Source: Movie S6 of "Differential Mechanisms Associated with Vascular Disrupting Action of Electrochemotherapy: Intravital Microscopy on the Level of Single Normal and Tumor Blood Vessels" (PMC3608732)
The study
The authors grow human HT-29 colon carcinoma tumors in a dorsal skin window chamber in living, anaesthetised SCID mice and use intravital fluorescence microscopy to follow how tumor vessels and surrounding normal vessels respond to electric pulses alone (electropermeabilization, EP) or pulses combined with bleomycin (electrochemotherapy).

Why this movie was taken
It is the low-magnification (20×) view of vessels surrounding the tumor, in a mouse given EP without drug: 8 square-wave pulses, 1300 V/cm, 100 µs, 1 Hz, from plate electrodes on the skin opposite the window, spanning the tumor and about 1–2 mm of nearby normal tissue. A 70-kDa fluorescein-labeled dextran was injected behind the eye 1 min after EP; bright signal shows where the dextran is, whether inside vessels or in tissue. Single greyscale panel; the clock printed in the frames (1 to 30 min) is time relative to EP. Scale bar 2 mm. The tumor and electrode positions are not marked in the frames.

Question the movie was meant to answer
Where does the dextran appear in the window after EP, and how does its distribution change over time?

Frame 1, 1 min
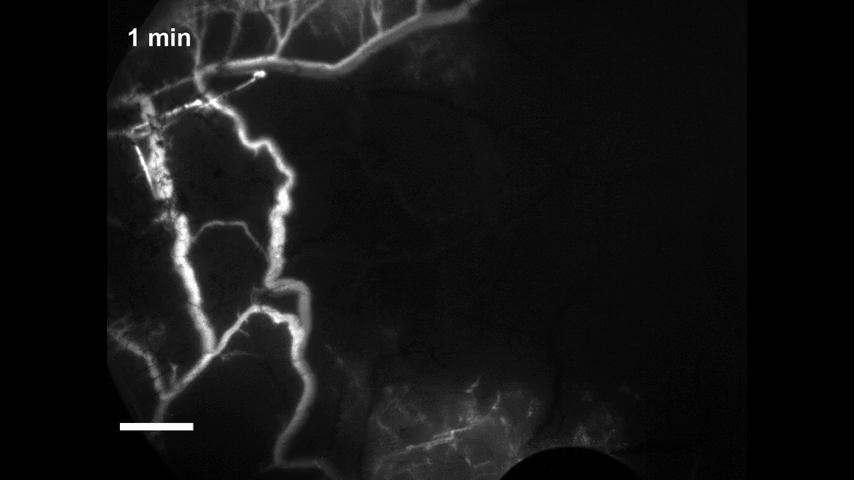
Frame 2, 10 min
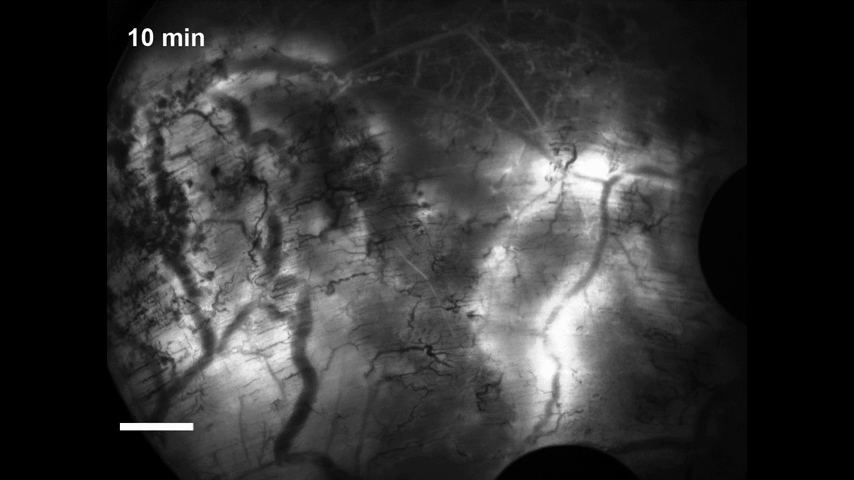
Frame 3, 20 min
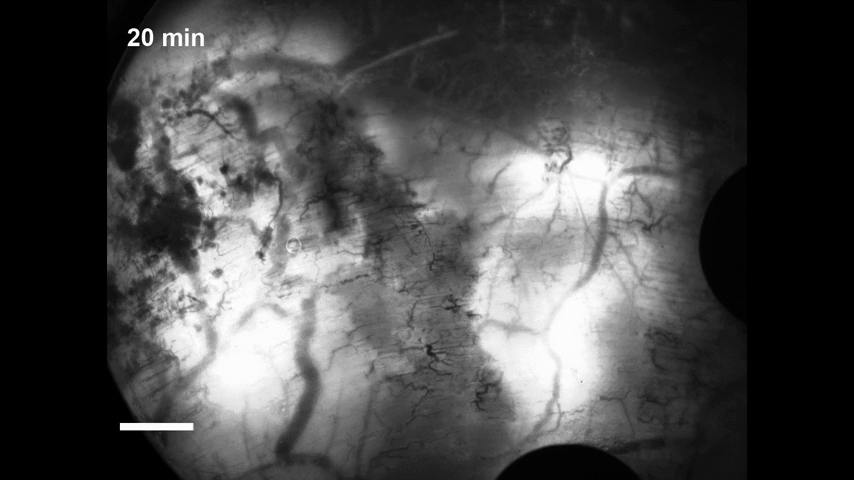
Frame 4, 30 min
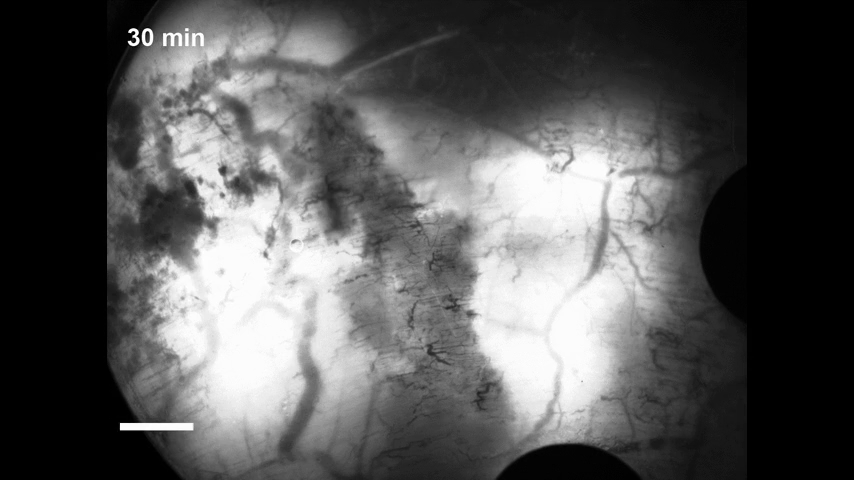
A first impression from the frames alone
A late-filling straight vessel beside a dark trunk may be a collecting lymphatic, or an artery released from spasm. Frames: the large trunk is labeled at 1 min but this companion is not. By 10 min both limbs are bright in dim tissue, and the far end lies at the edge of the intense pool. At 20 and 30 min the limb beside the trunk stays bright while the neighbouring trunk is dark, and the limb nearer the pool has largely lost its label. Established knowledge: arteries should fill before the veins they supply, and arteries, veins and collecting lymphatics often run together in skin. Lymph has few red cells, so it would not darken like a blood vessel. Inference: a lymphatic draining leaked dextran, with label held in one segment, fits the late filling and the opposite contrast. A constricted artery that reopened between 1 and 10 min and then fed the pool fits nearly as well. Either would matter: one shows where leaked tracer and drug go, the other marks a vessel controlling the delay. Identity is uncertain.

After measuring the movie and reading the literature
Possible lymph vessel carrying leaked dye after shocks
In one mouse whose skin vessels leaked after electric pulses, one thin straight vessel kept gaining dye for 40 minutes while the other small vessels around it faded, and its bright part stopped at one fixed bend, which fits a lymph vessel draining leaked dye but does not prove it.

What cannot be shown comes first. This is one mouse, imaged every 10 min, with no flow direction and no lymphatic marker, and the only other treated 20x movie (S7) shows no clear repeat. The lymphatic reading is therefore an inference.

The observation itself holds. Electric pulses make skin vessels constrict and then leak. At the top of the field a thin, straight, bent vessel is absent at 1 min and bright at 10 min. Its left limb then gains contrast (11, 24, 29, 33 grey levels at 10, 20, 30, 40 min) and falls to 8 at 50 min. Its right limb is strong only at 10 min (+21), with a faint return at 30.

Late filling says little, since a large control vessel also lacks dye at 1 min. The useful test is whether the limb behaves like the blood vessels around it. Of thin bright lines picked automatically at 10 min in the dim zone, 3 of 3 points on the left limb gained contrast by 40 min, against 0 of 33 elsewhere and 0 of 2 on the right limb. A reopened artery carries the same plasma as its neighbours and should fade with them. The left limb's bright part also stops at the same bend at 20, 30, 40 and 60 min, most sharply at 40 and 60, although brightness ran past it at 10 min. Together these fit a lymph collector that begins at the leak pool and holds dye up to a valve or junction.

Several measurements go against this. In S7, lines that are probably leak along trunk borders also gain contrast, so gain alone is not diagnostic and a sheath around a vessel or nerve remains possible. Part of the late loss may be background glow. One vertical vessel rose briefly from 10 to 20 min. The right limb fades like ordinary vessels, and at 50-60 min a dark line lies on or about 3 px beside its far path, so it may well be an arteriole. The idea that this vessel controls filling of the pool is not supported: a different, curved vessel joins the knot there.

The paper shows both limbs unmarked in Fig 5A, and a keyword read for 'lymph' found nothing. Lymphatic drainage of injected dextran is known; what would be new is seeing leaked plasma dextran drain this way after electropermeabilization. I rate lymphatic identity at about 55% for the left limb and 35% for the right.

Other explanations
(1) Constricted artery that reopened: about 20% for the left limb, about 45% for the right. For: the source paper describes constriction with flow returning at about 10 min; late filling is not special, since a large control vessel also lacks dye at 1 min; the right limb fades like the 33 other sampled points; dark line at its far end. Against, for the left limb: it should carry the same plasma as its neighbours, yet 0 of 33 other points brighten with it, and it reaches 67 against 45 for the trunk at 40 min; a fixed blunt end is not expected of a reperfused artery. (2) Leaked dextran in a perivascular, nerve or fascial sheath: about 20% for the left limb. For: S7 shows bright borders beside trunks that also gain dye; the limb starts at the leak pool. Against: it diverges from the trunk by eye (automated separation in a check did not track the trunk reliably and is not used), it is evenly thin, and it loses contrast while leak around it rises. (3) Optical artefact, fibre or display scaling: under 5%. Against: opposite trends within the same frame, tissue-like shift of the right limb. Exposure and display settings are not verified.

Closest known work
Nearest on mechanism: PMC3581585 (opened by keyword), mouse ear lymphatics drain 125 kDa dextran injected into skin, imaged for 30 min. Same: dextran, lymphatic drainage, minutes scale. Different: injected tracer, no pulses. Nearest on treatment: PMC3464392 (opened by keyword), same group, pulses in mouse skin window, vascular lock and dextran leak; passages returned for lymph/leak report no lymphatic vessel filling. PMC12006248 (opened by keyword): ablative-type pulses change lymphatic density over days, by histology; it cites Li et al. (not opened) for disrupted methylene-blue drainage after pulses in rabbit tumor, which points the other way. PMC4368817 (opened by keyword): model of dextran leak after pulses, no match for 'lymph'. PMC8654485 (opened by keyword): lymphatic uptake of injected tracers. PMC5818000 (listing only, not opened): lymphatics clear leaked red cells in embryos. Left as new: real-time filling of a candidate lymphatic with plasma tracer leaked after electropermeabilization, in one mouse.

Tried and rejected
The beaded bright straight line ending in a bulb at 1 min (x 165-265) as the same vessel blocked upstream: not in line with the left limb and not bright there at 10 min. Automated search for long late straight lines: the left limb is the largest hit in S6 (n=124), but smaller S6 hits (for example x 438-456, y 364-372, near 0 at 10 min to 10 at 40 min, inside the leak area), trunk borders in S7 and ordinary vessels in S5 are also found, so it does not identify lymphatics. Phase-correlation shifts were inconsistent for some patches. A hand-placed capillary profile was too noisy and was replaced by bed-wide and automatic measures. Automated limb-to-trunk separation failed to follow the trunk. The first reader's point that lymph would not darken like blood is weak, because contrast depends on how bright the surrounding tissue is.

